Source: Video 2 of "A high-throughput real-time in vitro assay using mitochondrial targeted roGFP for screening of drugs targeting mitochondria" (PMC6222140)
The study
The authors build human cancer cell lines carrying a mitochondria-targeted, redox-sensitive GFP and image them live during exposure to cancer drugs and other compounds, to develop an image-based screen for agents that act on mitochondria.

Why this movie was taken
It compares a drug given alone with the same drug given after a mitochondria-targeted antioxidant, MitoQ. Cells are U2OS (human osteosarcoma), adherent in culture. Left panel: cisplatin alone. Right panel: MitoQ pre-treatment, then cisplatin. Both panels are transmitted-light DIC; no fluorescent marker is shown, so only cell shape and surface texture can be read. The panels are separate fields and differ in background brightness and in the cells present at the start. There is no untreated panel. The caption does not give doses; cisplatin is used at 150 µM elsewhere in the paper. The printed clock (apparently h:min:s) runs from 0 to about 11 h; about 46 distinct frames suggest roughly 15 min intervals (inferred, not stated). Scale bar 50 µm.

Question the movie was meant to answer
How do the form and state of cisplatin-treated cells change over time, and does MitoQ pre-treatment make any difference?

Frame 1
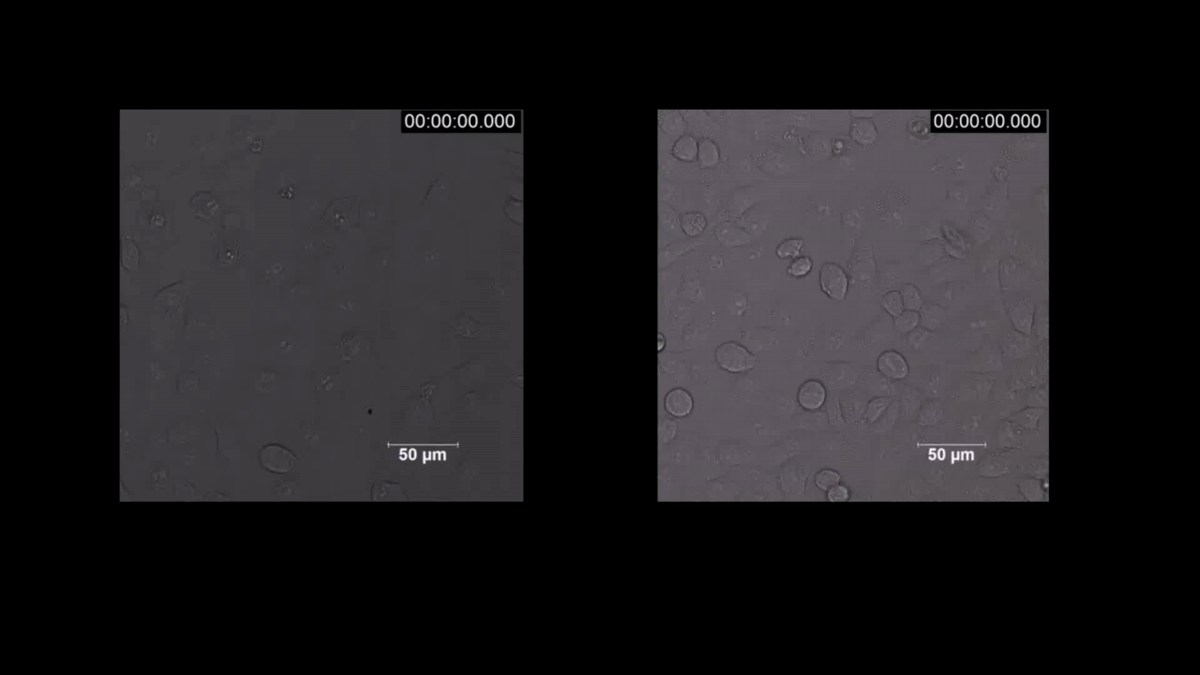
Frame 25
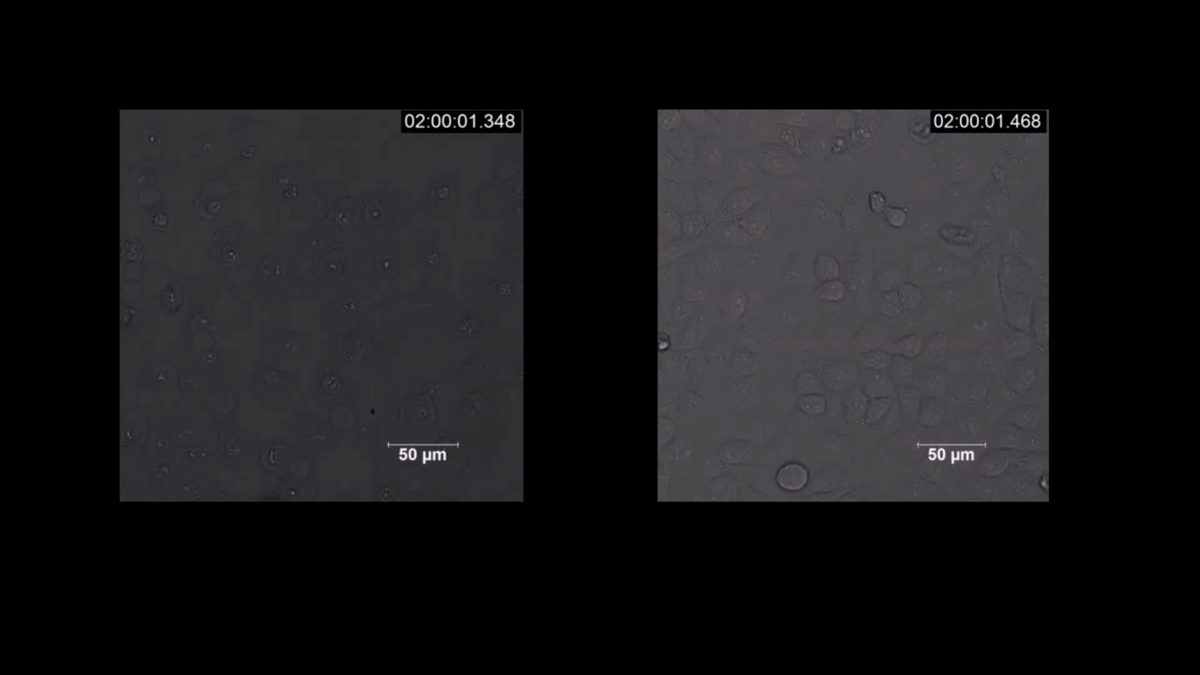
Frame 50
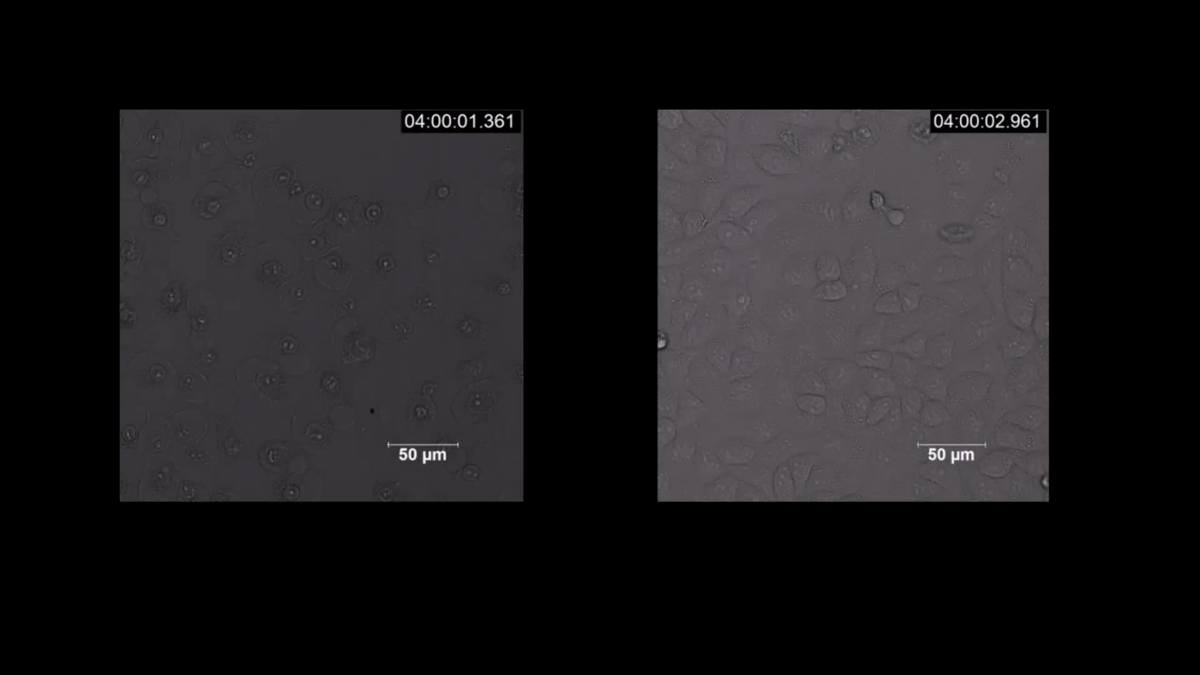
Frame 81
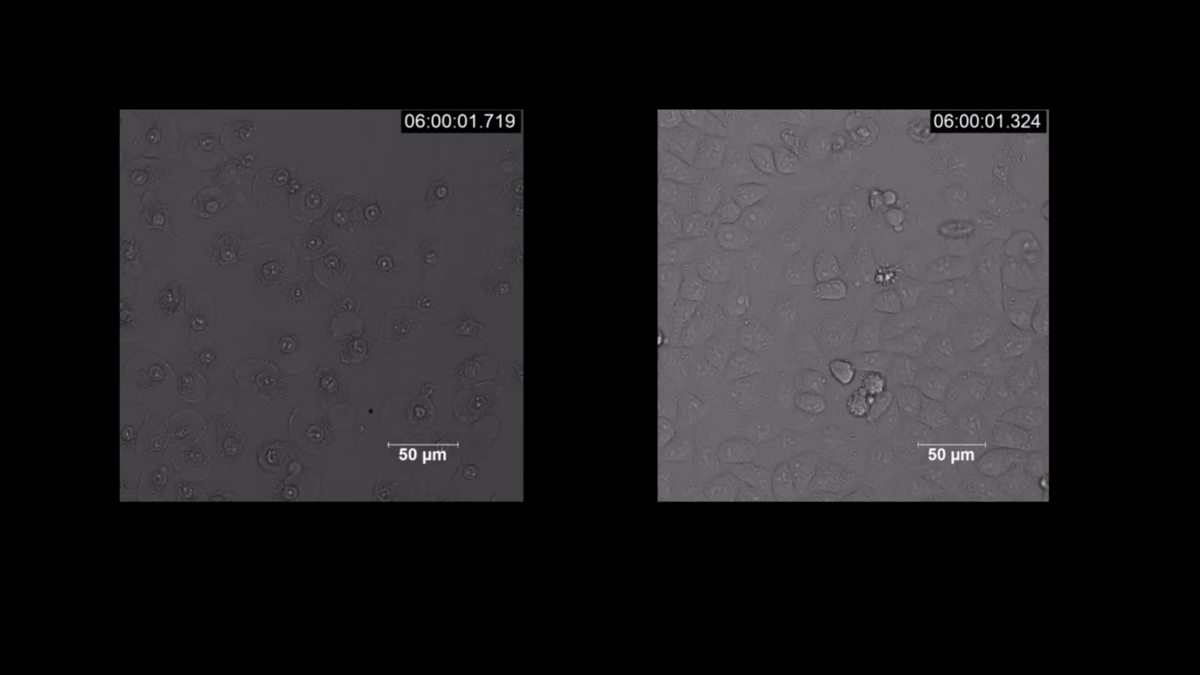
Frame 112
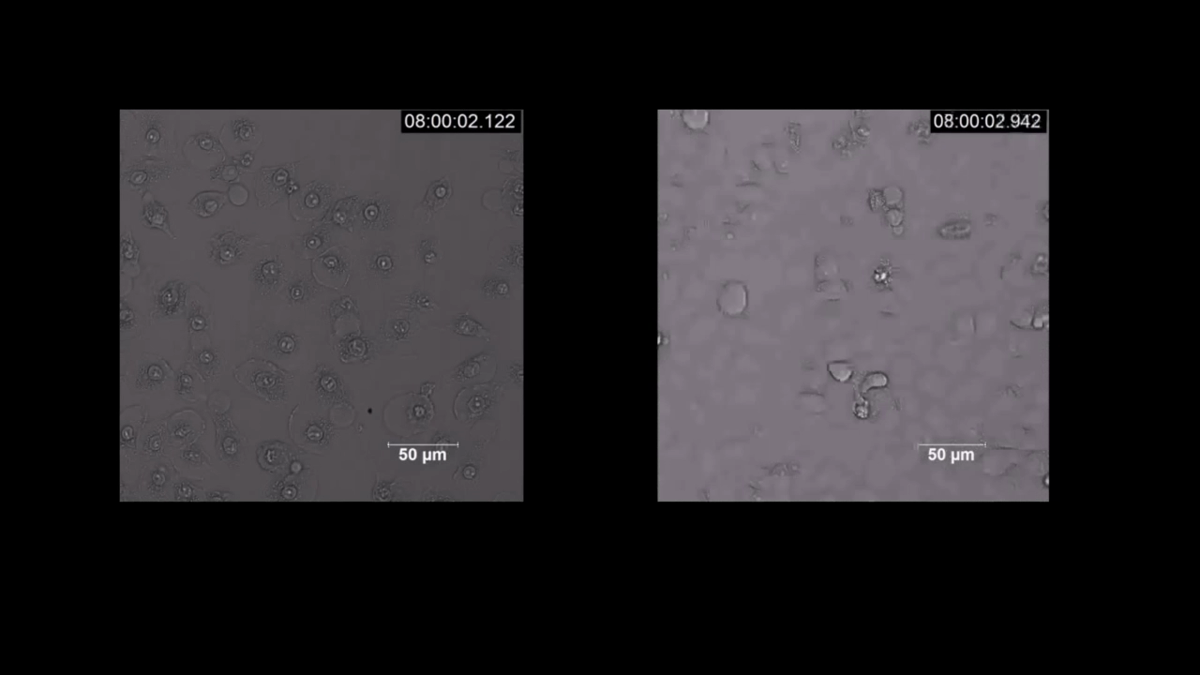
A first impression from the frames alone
Collapse and blistering within an hour while cells stay attached. Seen: between 0 and 1 h, long-edged and raised cells give way to granular centres, many with a smooth disc about 13–17 µm across. Larger outlines follow at 3–4 h. Established: p53-driven transcription and apoptosis after Pt-DNA damage normally take many hours. Inference: the trigger is probably acute membrane, pump, thiol or mitochondrial injury rather than nuclear DNA damage. Alternatives are drug added before the clock started, or a handling or osmotic insult limited to this well.

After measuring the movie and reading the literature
Cells blister and die over four hours
In one well given cisplatin without the antioxidant, still-attached cells turn one by one into blistered, motionless remains over about four hours rather than mostly within one, and the movie cannot tell whether the drug's action away from DNA, its dose and timing, or handling of the well caused it.

What cannot be tested comes first: there is no vehicle well, no replicate, no image from drug addition and no viability marker, so the cause of this death cannot be settled from the movie.

What is seen: in one cisplatin-only field, U2OS cells turn into granular nuclei inside thin, attached remains, some beside smooth round blisters. The movie holds twelve hourly images. One oval and two sharp-edged cells visibly collapse between the first two. But 'most cells within an hour' is not supported. Of 47 automatic picks at 5 h, 6, 15, 23, 33 and 46 match their final form at 0-4 h at the stricter threshold. A visual check removed three picks that were dust, debris or a blister edge; 4 of about 44 cells clearly had the final form at 0 h, with a fifth doubtful, and about 14 at 1 h. Collapse is therefore staggered over about four hours and mostly on camera. The looser threshold also passes 26 of 58 MitoQ picks at 0 h, so it measures persistence, not death. Early images are compressed and may hide faint features.

About eleven blisters are visible at 1 h by eye. Four of six fitted were 13.6-17.1 um; one was 8.6 um and one fitted poorly. Four shrink to 6-13 um by 11 h. After 5 h the field is nearly still, while the MitoQ field keeps changing.

The form fits oncosis better than classical apoptosis (inference). Camptothecin cells round up and fragment instead. A review already states that high cisplatin gives oncosis, and 100 ug/ml gives cleaved caspase-3 in 2-4 h in HeLa S3; speed alone therefore does not point away from DNA damage. Cisplatin necrosis with early ROS is also published.

Against a general fast action of cisplatin, the only other cisplatin movie keeps mitochondrial texture and shifts slowly until about 10 h, and Fig 2D, at 150 uM, marks events from 8 h. Dose and delay for this movie are unstated; Methods add drug before staining and positioning, so some earlier exposure is likely. The few cells changed at 0 h could be ordinary background death, near the roughly 10% control level in Fig 2F, and do not prove it.

The paper cites the movie only for MitoQ protection; the Supp Fig 4 picture could not be opened. What is new is small: an hourly shape record from one well, consistent with a known kind of death. A DNA-independent trigger remains possible and untested.

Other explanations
(1) Handling, osmotic or solvent insult in this well (about 25%): for, no vehicle panel, one well, slow Video 1; against, only that MitoQ also lowers cisplatin's effect at 24 h in Fig 2F, which does not test the first hours. (2) Acute non-nuclear cisplatin injury beginning after clock zero, the first reader's idea (about 20%): for, most cells convert on camera within 4 h; against, no marker tests it, Video 1 slow, and rapid caspase activation at high dose is already published, so speed does not exclude a DNA-damage or apoptotic route. (3) Codec or contrast artefact as the whole account (under 5%): it may hide faint cells at 0 h, but the oval and edged cells visibly convert. (4) Apoptosis with secondary necrosis: cannot be excluded without caspase and membrane markers; few fragmented or detached cells are seen, unlike camptothecin. Rivals 2 and 4 overlap with the best explanation, so these figures are rough.

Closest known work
Nearest: PMC11393741 (opened), a review: low cisplatin gives apoptosis, higher gives oncosis with blebbing and nuclear dilatation. Same kind of death; differs in having no U2OS hourly record in the passages read. PMC3135565 (opened): 100 ug/ml cisplatin, cleaved caspase-3 at 2-4 h in HeLa S3, PARP-1 cleavage by 4 h in A2780, necrosis also measured; same early hours, no blister imaging, other cells. PMC5552129 (opened): cisplatin necrosis with early ROS in p53-null HCT-116, rescued by NAC and TIRON; other cells, 24-48 h read-outs. Abstract only: PMC3513597, PMC9448686. Left as new: only the hourly shape record in U2OS, from one well.

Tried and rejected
My first reading, that much of the field had collapsed before clock zero (6-11 of 47), failed a visual check: 4 of about 44, a fifth doubtful, with the dust speck and debris among the matches. Misplaced scale-bar mask gave false correlations near 0.95, redone. Automatic disc detector failed, finding 25 circles in the cisplatin panel and 55 in the MitoQ panel at 1 h because it marks nuclei and live cells; disc counts are by eye. Scale bar not recovered automatically; 70 px per 50 um read from the picture. Late fits of discs D and E jump to other edges and are not used. Searches for rapid non-genomic cisplatin effects found no matching U2OS record.

